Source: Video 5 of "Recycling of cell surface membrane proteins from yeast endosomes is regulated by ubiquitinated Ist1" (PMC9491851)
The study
The authors use live budding yeast (Saccharomyces cerevisiae) to study how surface membrane proteins, including nutrient transporters, traffic inside the cell.

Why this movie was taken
Wild-type cells co-express Mup1-GFP (the methionine transporter, green) and Sec7-mCherry (a marker of the trans-Golgi network, magenta). Panels left to right: Mup1, Sec7, merge; the merge is missing in the last frame. Under the likely identification, cells received 20 µg/ml methionine for 30 s, then methionine-free medium, by medium exchange during 4D Airyscan confocal imaging, at 30-60 s intervals. Playback is 7 frames per second. No clock or scale bar is visible in the two frames seen.

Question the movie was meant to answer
Where is the Mup1 signal before, during and after methionine exposure, and does it coincide with Sec7 at any time?

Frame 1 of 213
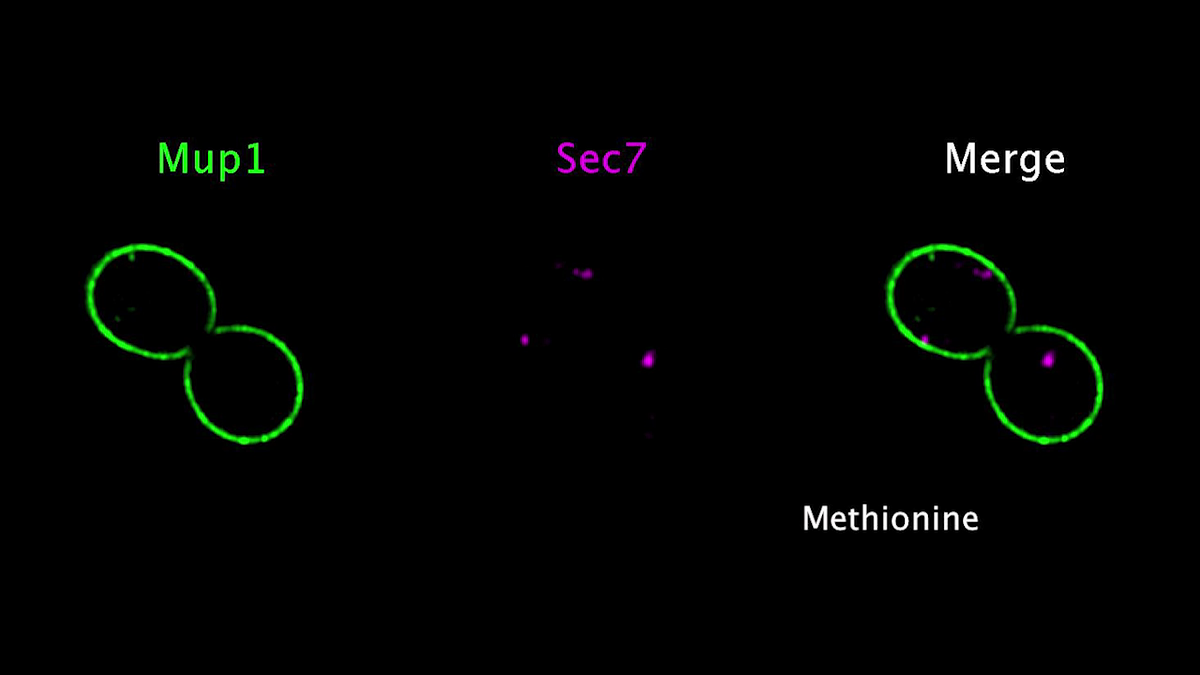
These two joined yeast cells, a mother and a large bud, are holding Mup1, their high-affinity methionine transporter, almost entirely at the plasma membrane. Mup1 is a continuous rim around both, slightly patchy, perhaps where it concentrates in eisosome-associated domains, which other work shows. The rim is open at the neck, so no Mup1-lined septum separates the cells in this plane.

In other work, methionine transport shifts Mup1's conformation, allowing the Rsp5 ligase with its adaptor Art1 to ubiquitinate it. Endocytosis follows, then ESCRT-dependent sorting to the vacuole for degradation, or recycling to the surface. Sec7, the Arf exchange factor, marks late Golgi cisternae, which yeast scatter through the cytoplasm; here they are a few separate puncta. Because the trans-Golgi network has been proposed to act as yeast's early endosome, the experiment asks whether internalised Mup1 enters it.

The methionine label is already on, but the pattern still looks like the pre-response state. The mother contains only a few faint Mup1 spots, one just beneath the membrane, probably basal endocytic or newly made transporter. None coincides with Sec7; a Sec7 punctum touching the rim probably just lies close to it. No GFP fills a vacuole, arguing against substantial earlier degradation.

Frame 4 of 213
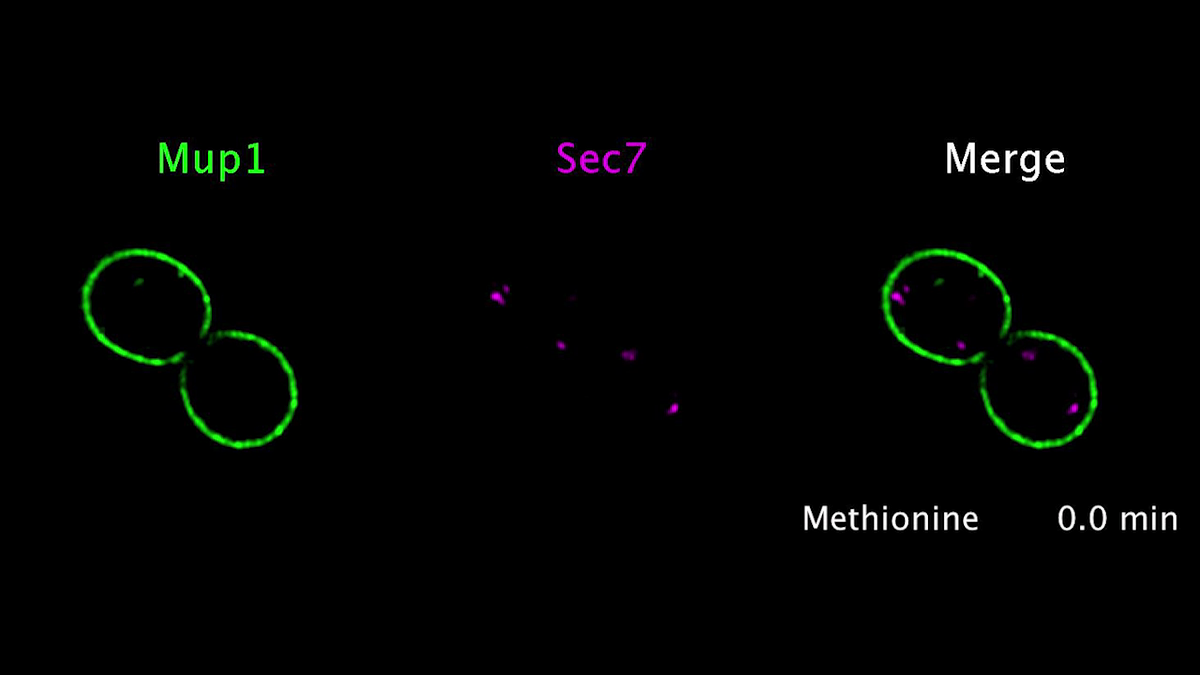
The cells have not yet visibly responded to methionine. The on-screen clock now reads 0.0 min, which fits the earlier reading of a pre-response state. Mup1 still forms an essentially complete rim around mother and bud, and neither vacuole has filled with GFP. That is expected, because ubiquitination, coat assembly and vesicle scission must all come before transporter builds up inside.

The mother again holds only a couple of faint Mup1 spots, one against the membrane and one deeper, and neither overlaps Sec7. With so few in both frames, they are probably still basal traffic rather than a methionine-induced wave.

The Sec7 compartments have a new arrangement, with a cluster at the mother's far end, one near the neck and two in the bud. Late Golgi cisternae are known to drift and to gain and lose Sec7 as they mature, though a shift in focal plane could contribute. Such turnover means that a single Mup1–Sec7 contact would be weak evidence of cargo entry.

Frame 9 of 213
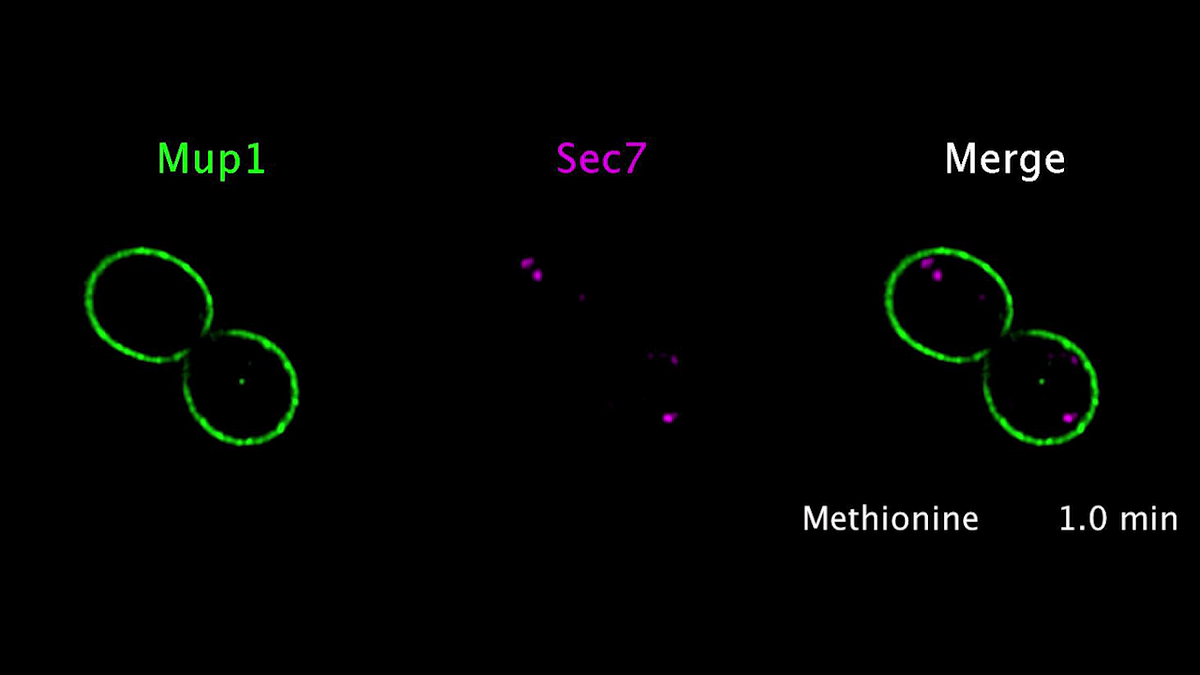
One minute in, these cells still keep nearly all of their Mup1 at the surface. Both rims remain continuous with no obvious loss, so any transporter internalised so far is a small fraction, below what rim brightness can show.

The bud now contains one compact Mup1 spot deep in its interior, which appeared by 0.5 min and has stayed in nearly the same place. Its persistence suggests a real compartment, probably an endosome, rather than a passing vesicle. It could hold the first methionine-driven cargo, but the mother's earlier spots have gone from this plane, so basal traffic or an organelle drifting into focus is equally plausible.

That spot carries no detectable Sec7 at either time, so Mup1 can occupy a compartment without this trans-Golgi marker. Meanwhile, the Sec7 cisternae rearranged again within each 30 s step, too quickly to follow individually. One in the mother briefly touched the rim at 0.5 min, but this is more likely proximity than cargo transfer.

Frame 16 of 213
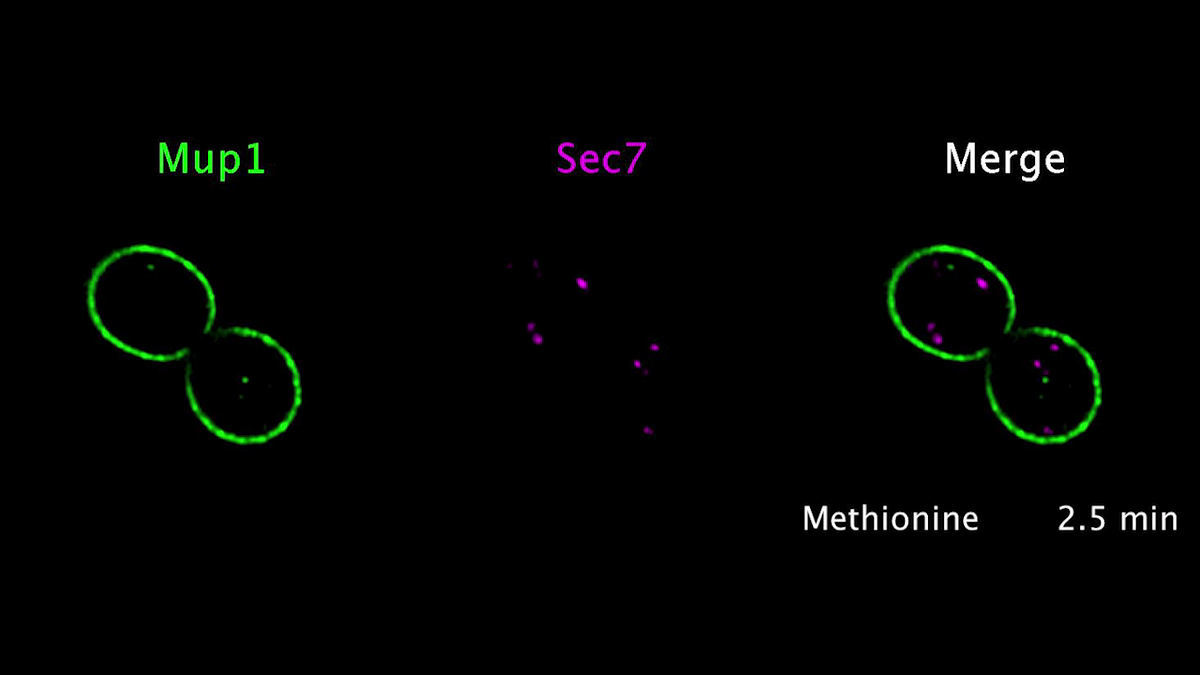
Mup1 may be starting to enter the cell in small amounts, but the response is still marginal. At 1.5 min the mother had a Mup1 spot just beneath the membrane toward the neck, and the bud had one near its cortex. Both were gone from this plane by 2.0 min, as expected of mobile endocytic carriers, though movement out of focus would look the same. The rims remain intact, and no GFP fills a vacuole.

The deep bud compartment appears to persist, despite dimming and shifting slightly at 1.5 min. A fainter Mup1 spot joins it from 2.0 min, and the mother has a new spot away from the neck at 2.5 min. This fits slow endosomal accumulation but could still be basal traffic.

Sec7 cisternae now lie beside some Mup1 spots, including the deep bud one, without clear overlap. Such closeness could allow exchange but does not show it.

The methionine label was on before clock zero and also stays on throughout the companion pulse-chase movie with Vps4. It therefore probably names the experiment rather than timing the exposure, and leaves the presumed 30 s pulse open.

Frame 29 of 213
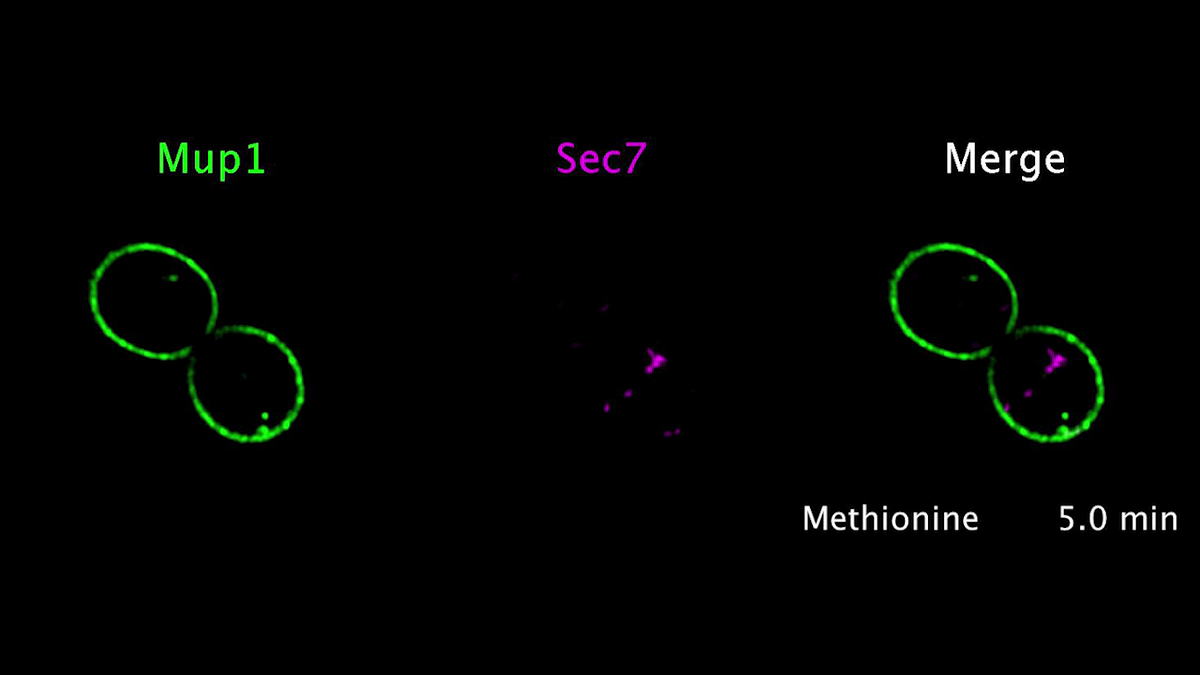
Internalised Mup1 is now more conspicuous, although most of the transporter remains at the surface. At 3.5 min mother and bud each contain two Mup1 spots, yet by 4.0 min the bud has none and the mother shows only a short inward extension of its rim. A spot then appears near the bud's distal cortex at 4.5 min, and by 5.0 min a bright round body sits there beside a thickened patch of rim. This could be endocytic cargo gathering in an early endosome, but a mobile compartment entering the plane would look similar.

Weak Sec7 puncta partly overlap that cortical patch, the first overlap with apparently internal Mup1. The round body beside it lacks Sec7, and the nearby rim makes mere proximity possible. Elsewhere in the bud, Sec7 forms a larger branched cluster without clear Mup1, probably grouped cisternae.

The deep bud spot vanished at 3.0 min, so my earlier reading of one persistent compartment is uncertain. Neither vacuole has filled with GFP.

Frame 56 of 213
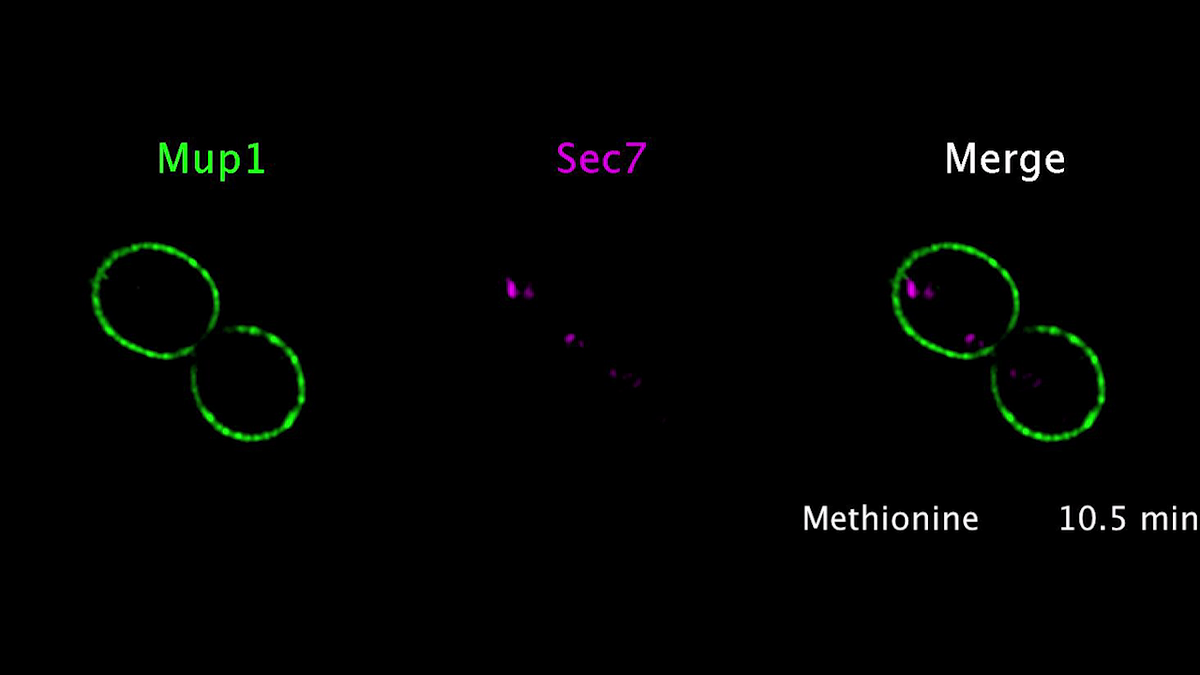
The small internal pool of Mup1 clears only in an uneven way, while the transporter stays abundant at the surface. The bud holds one or two Mup1 compartments from 5.5 to 7.0 min, the larger one stretched by 6.5 to 7.0 min, and they have dimmed by 7.5 min. A moderately bright one is there again at 8.0 min, and two lie near the bud's cortex at 9.0 min together with one beneath the mother's membrane. Almost nothing is left inside at 10.0 and 10.5 min. With so few spots, movement out of focus could contribute.

Even at 5.5 min the internal spots hold only about 2% of the signal in the rim. In the companion short-interval movie of Mup1 and Sec7, internal Mup1 multiplies to roughly half the rim's signal within four minutes, so the response here is weak by comparison, as a brief pulse would predict. The cargo may have recycled or reached the vacuole. No vacuolar GFP is visible, but so small an amount might be undetectable.

Sec7 cisternae lie near the internal Mup1 spots without clear overlap. Sec7 puncta do coincide with Mup1 at the bud's rim, at 6.5 and again at 8.0 min, where mere proximity to the membrane is likely. In the mother, a rim bulge at 7.5 min and a short inward spur at 10.5 min, touching a bright Sec7 cluster, may be membrane invaginations or docked endosomes.

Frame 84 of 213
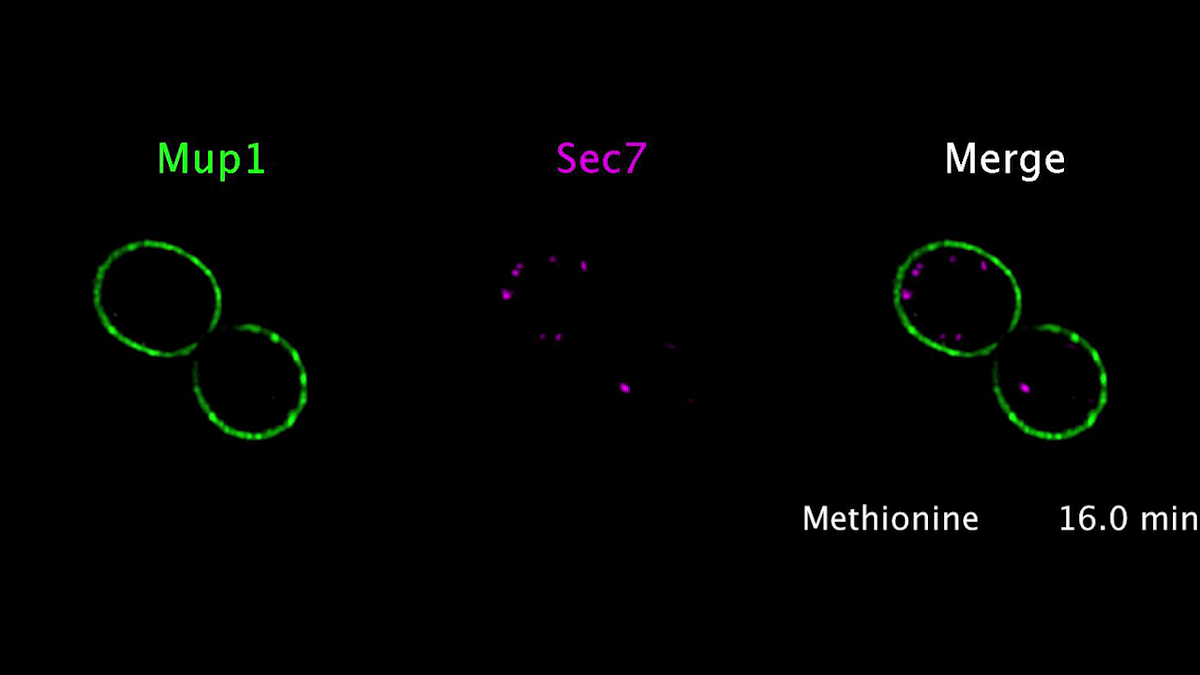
Mup1 remains overwhelmingly at the surface, with only sparse, intermittent traffic inside. A bright spot is back in the bud at 11.0 min, a deep one is faint at 11.5 and 12.0, bright again at 12.5 and gone by 13.0 min. Another lies beneath the mother's neck-side membrane at 14.0 and 15.0 min. In the bud, a few small spots near the distal cortex at 15.0 min are followed by one bright spot at 15.5 min, and by 16.0 min only faint specks remain. These are probably small endosomes or vesicles, and compartments drifting through the plane would explain the flicker as well as uptake and clearance would. Their return means the internal pool had not cleared for good by 10.5 min.

None clearly overlaps Sec7, even where the mother's spot sits near a bright cisterna at 14.0 min. At 12.5 min a bright Sec7 punctum does coincide with a bright patch of the bud's rim, most likely because it lies against the membrane. The Sec7 cisternae keep rearranging, and by 16.0 min the mother's lie mostly around its periphery, perhaps because a vacuole fills its centre.

The cells show no sign of the strong Mup1 downregulation that sustained methionine causes in other work, in which the transporter is sent rapidly to the vacuole (PMC5940143). This favours a brief exposure with limited uptake, or recycling balancing it. The lack of vacuolar GFP is weaker support, because bleaching during time-lapse imaging can hide vacuolar GFP (PMC7860119) and faint signal is clipped to black here.

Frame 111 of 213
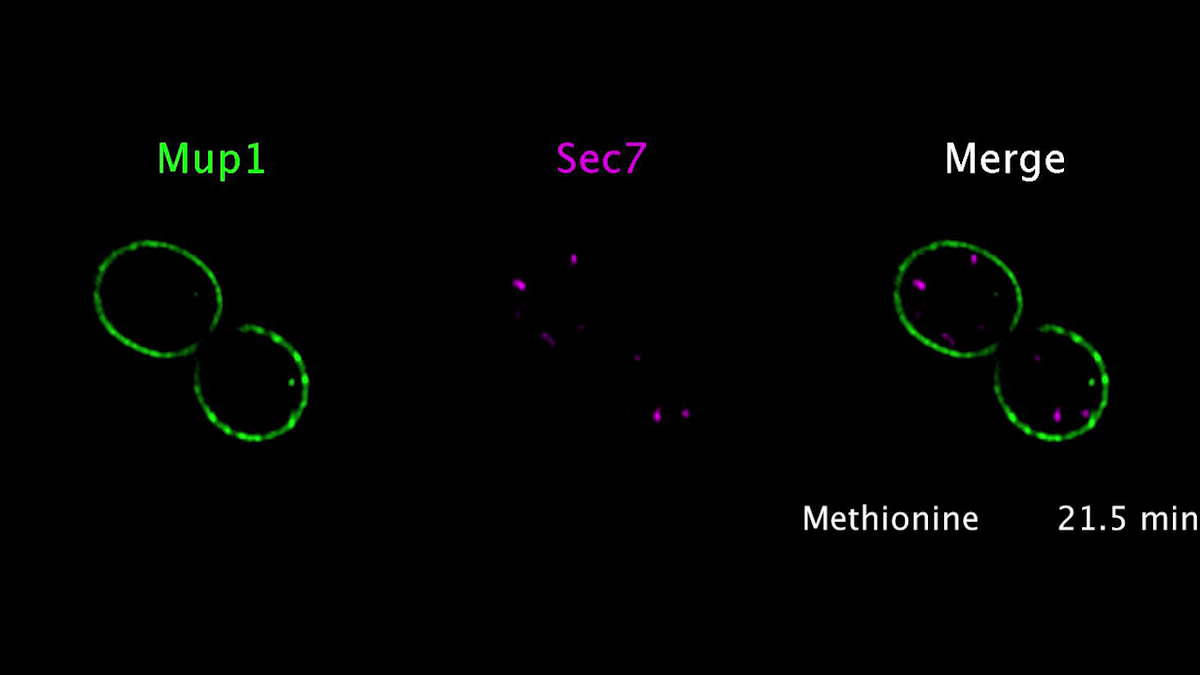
Mup1-bearing compartments have become visible again after a short quiet spell, and they remain distinct from the trans-Golgi network. A bright deep spot in the bud at 16.5 min is gone at 17.0 min, and both cells are nearly free of internal Mup1 until 18.0 min. A faint deep spot then appears in the bud at 18.5 min. By 19.5 min the bud holds two spots and the mother a bright one just beneath its membrane on the neck side. From 20.0 to 21.0 min a bright spot stays deep in the bud at nearly the same depth, which suggests one compartment lasting at least a minute, while the mother's spots are fainter. By 21.5 min the bud's main spot lies near its distal cortex. These are probably mobile endosomes, but the sampling is too sparse to follow their direction or tell a new wave from drift into focus.

Sec7 cisternae lie close to several of these spots, yet none clearly overlaps. Repeated separation weakens the case for long residence in Sec7 cisternae, although brief transit between images could be missed.

Both rims persist but have dimmed by roughly a third since the start, which could be bleaching, loss from the membrane, or both. No vacuolar GFP appears, so there is no sign of bulk degradation.

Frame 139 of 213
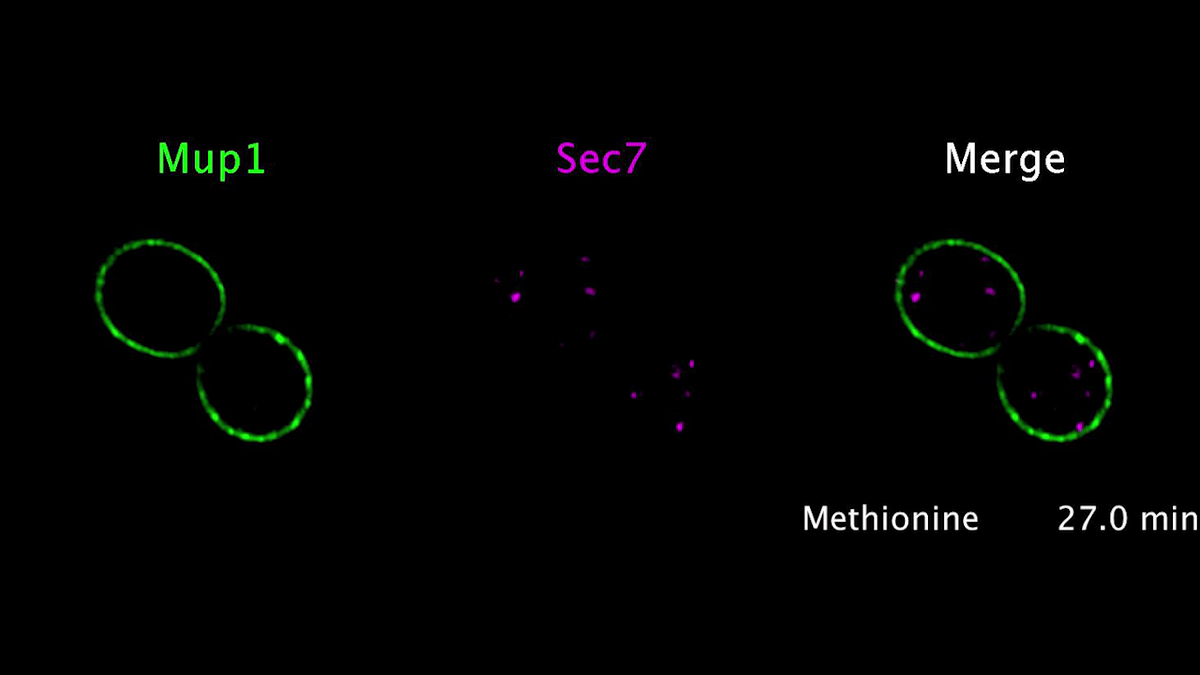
Mup1 keeps cycling through a few small compartments in the bud, with no net shift of transporter inward. The bud's spot lies against its cortex at 22.5 min, none is obvious at 23.0 min, and two sit deep at 23.5 min. A single bright one is then progressively nearer the bud's flank at 24.0 and 24.5 min. Two are inside at 25.0 min, a central one at 26.0 min and one nearer the cortex at 26.5 min; only a trace remains at 27.0 min. These are probably mobile endosomes, whose cargo may recycle, though they could also simply leave the plane.

In the mother, a Mup1 bulge on the inner face of the neck-side membrane shows from 22.5 to 24.0 min, nearer the neck at the end, and is gone by 24.5 min. That is long for one endocytic vesicle, which in other work forms within about a minute, so a docked endosome or successive carriers are likelier. Mup1 spots have recurred on this side, perhaps reflecting traffic polarised toward the neck.

Sec7 cisternae regroup, including a large bright body in the bud at 23.0 min. At 25.5 min Sec7 puncta coincide with the bud's rim at the flank the Mup1 spot had approached a minute earlier, which could be cargo meeting a cisterna or simply two organelles against the membrane. One very faint deep bud punctum carries both markers at that time, too dim to weigh. The brighter internal spots stay free of Sec7. The rims persist and no vacuolar GFP appears.

